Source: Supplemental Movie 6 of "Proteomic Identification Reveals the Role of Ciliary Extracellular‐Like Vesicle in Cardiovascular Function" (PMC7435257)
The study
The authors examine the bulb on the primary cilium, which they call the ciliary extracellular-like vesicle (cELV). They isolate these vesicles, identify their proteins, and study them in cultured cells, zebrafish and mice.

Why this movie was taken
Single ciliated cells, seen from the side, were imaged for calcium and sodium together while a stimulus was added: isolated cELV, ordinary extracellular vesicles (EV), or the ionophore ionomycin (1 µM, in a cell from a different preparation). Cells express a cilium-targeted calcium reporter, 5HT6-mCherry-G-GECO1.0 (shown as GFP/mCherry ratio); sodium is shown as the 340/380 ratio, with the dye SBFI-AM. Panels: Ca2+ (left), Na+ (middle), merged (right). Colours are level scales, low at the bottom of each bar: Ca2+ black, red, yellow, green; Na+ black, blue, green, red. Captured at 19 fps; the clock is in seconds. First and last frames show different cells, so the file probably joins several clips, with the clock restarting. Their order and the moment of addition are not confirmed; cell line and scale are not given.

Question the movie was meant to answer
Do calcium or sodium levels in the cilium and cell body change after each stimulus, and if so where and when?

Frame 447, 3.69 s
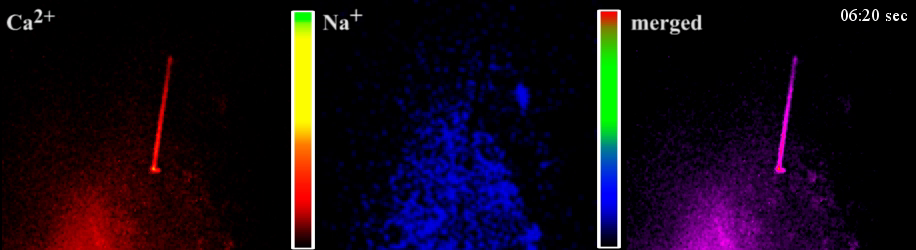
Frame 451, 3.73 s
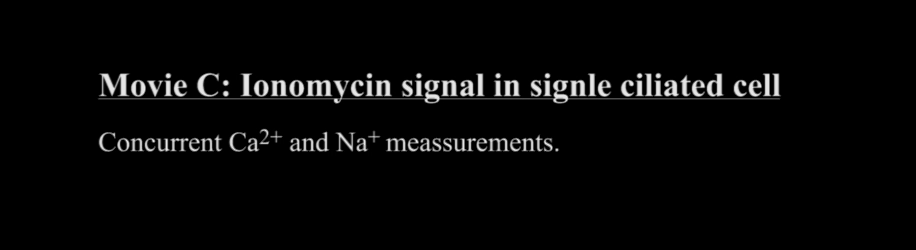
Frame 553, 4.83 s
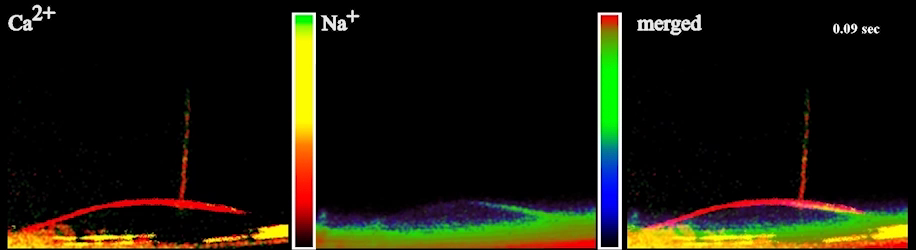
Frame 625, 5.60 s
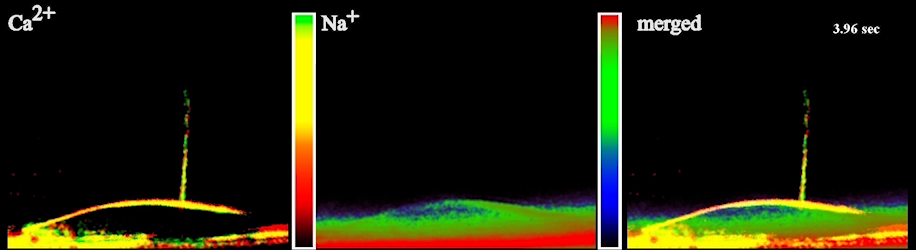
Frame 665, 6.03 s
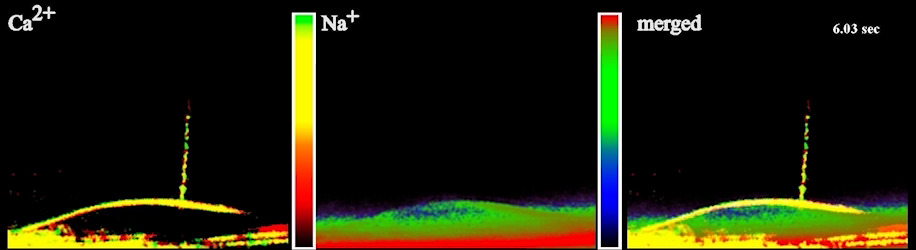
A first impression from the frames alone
Ionomycin calcium rises in the upper cilium before the lower cilium and the apical rim. Seen: at clock 1.80-1.89 s the upper shaft has many high-ratio pixels while most of the rim is still near its start. The lower shaft is only partly raised, dips, then rises by about 2.9 s, after the rim. Established: an ionophore loads membrane-bounded volumes in proportion to surface area over volume. Inference: a uniform thin cilium should fill evenly, so tip-side priority suggests the base loses calcium to the larger cell body, uneven pumping or buffering, or ionomycin reaching the outer cilium first. Sparse reporter and blended images make the order uncertain.

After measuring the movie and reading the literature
Tip-first calcium is probably a display effect
In the one ionomycin-treated cell filmed, the outer half of the cilium seems to fill with calcium first, but mostly because the reference dye is faint there; the green calcium signal brightens by about the same factor in both halves in the same picture, and the film cannot settle any finer order.

What cannot be done comes first. There is one ionomycin-treated cilium, no raw images, and no other movie opened shows the condition. The cause of any order is untested.

The first reader saw the outer half of this cilium turn yellow-green at about 1.8 s while the inner half and most of the rim stayed red. The colours are there. Whether calcium rose in that order is another matter.

The clip fades between source pictures roughly 0.6 s apart, so "1.80-1.89 s" is one picture. The panel is not a level scale: many colours are absent from the bar, unlike the EV clip. After channel leakage is removed, red is practically the same picture throughout. Figure S4c agrees: changing GFP over mCherry that looks the same at all six times. Yellow-green therefore means green where red is faint, and red is three times fainter in the outer shaft, which already has twice the apparent ratio at 0.09 s.

In green alone the halves match at 1.80 s: 2.18-fold above, 2.29-fold below, overlapping intervals. The outer half is ahead in three of nine ways of drawing the regions at 1.80 s and four of nine at 1.26 s.

Several measurements go the other way. In the 2.43 s picture the outer half stays above baseline while the inner half returns to it, in nine of nine drawings, though row resampling gives only 78%. The inner shaft then rises nearly four-fold, after the rim, as the reader said. Relative to its later level, the outer half first crosses half-way one picture earlier (80% of resamples). The last crossing reverses that, because the outer signal wanders and drops below baseline at 4.77 s. With mCherry coarsely matched, the outer half is still higher at 1.80 s, but it started higher.

I therefore judge the tip-first appearance a faint-reference display effect plus noise, about 80% for this cell, lowered from 90%. That contrast or focus makes the 2.43 s dip is inference; picture-to-picture changes in speckle, saturation and alignment are seen.

Most of the rim does lag the cilium, although the right rim rises with it. The authors report this: ciliary calcium rises about four times faster than cytosolic with ionomycin, N=6 in Figure S5c. The nearest paper opened, PMC9813980, shows spontaneous flashes that can run from tip to base. Only an ionomycin-driven order would be new, and it is not established here. Raw GFP and mCherry images from several cilia would settle it.

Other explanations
(a) Cilium rises before most of the rim: about 75% likely real in the authors' data. For: in this cell both shaft halves rise by 1.80 s while left/central rim waits to 2.43 s; N=6 traces in Fig S5c agree. Against: right rim and cell bottom change at 1.26 s; display is processed. Already in the paper. (b) A real upper lead in calcium, any cause: about 15-20%. For: first half-level crossing and the 2.43 s image. Against: equal fold at 1.80 s; unstable upper signal; order reverses with last crossing. Within (b): ionomycin reaching the outer cilium first (it was pumped in; direction unknown), drainage of the base into the cell body (lower shaft falls in 1 image, but beside a rim that is rising), or uneven pumping/buffering. None of these causes was tested, and nothing here separates them.

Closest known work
Nearest: PMC9813980 (opened, passages): spontaneous ciliary calcium flashes in beta-cells spreading along the cilium, some tip to base, some with 5HT6-G-GECO1; differs in stimulus (no ionomycin order in the passages read). PMC7435257 (source; supplement opened): cilium faster than cytosol after ionomycin; no position along the shaft. PMC4448211 (opened, passages): ionomycin raises a ciliary FRET calcium sensor; video at 10 s intervals, no tip/base order in passages read. PMC4112737 and PMC3860264 not available. What would be left as new: only an ionomycin-driven order along the shaft, which this clip does not establish.

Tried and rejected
Inverting the colour bar to calcium levels: rejected, colours do not lie on the bar. Decoding the cELV clip as a comparison: over 40% of lit pixels off the bar, nothing concluded. Width/split variation: no consistent order at 1.26 or 1.80 s (upper larger in 4 of 9 and 3 of 9), consistent upper excess at 2.43 s (9 of 9). Half-level timing: first crossing favours the upper shaft, last crossing the lower, so timing was not used as support for either. Positive control: the green measure catches the rim jump (3 to 61) and the later lower-shaft rise (3.8x).

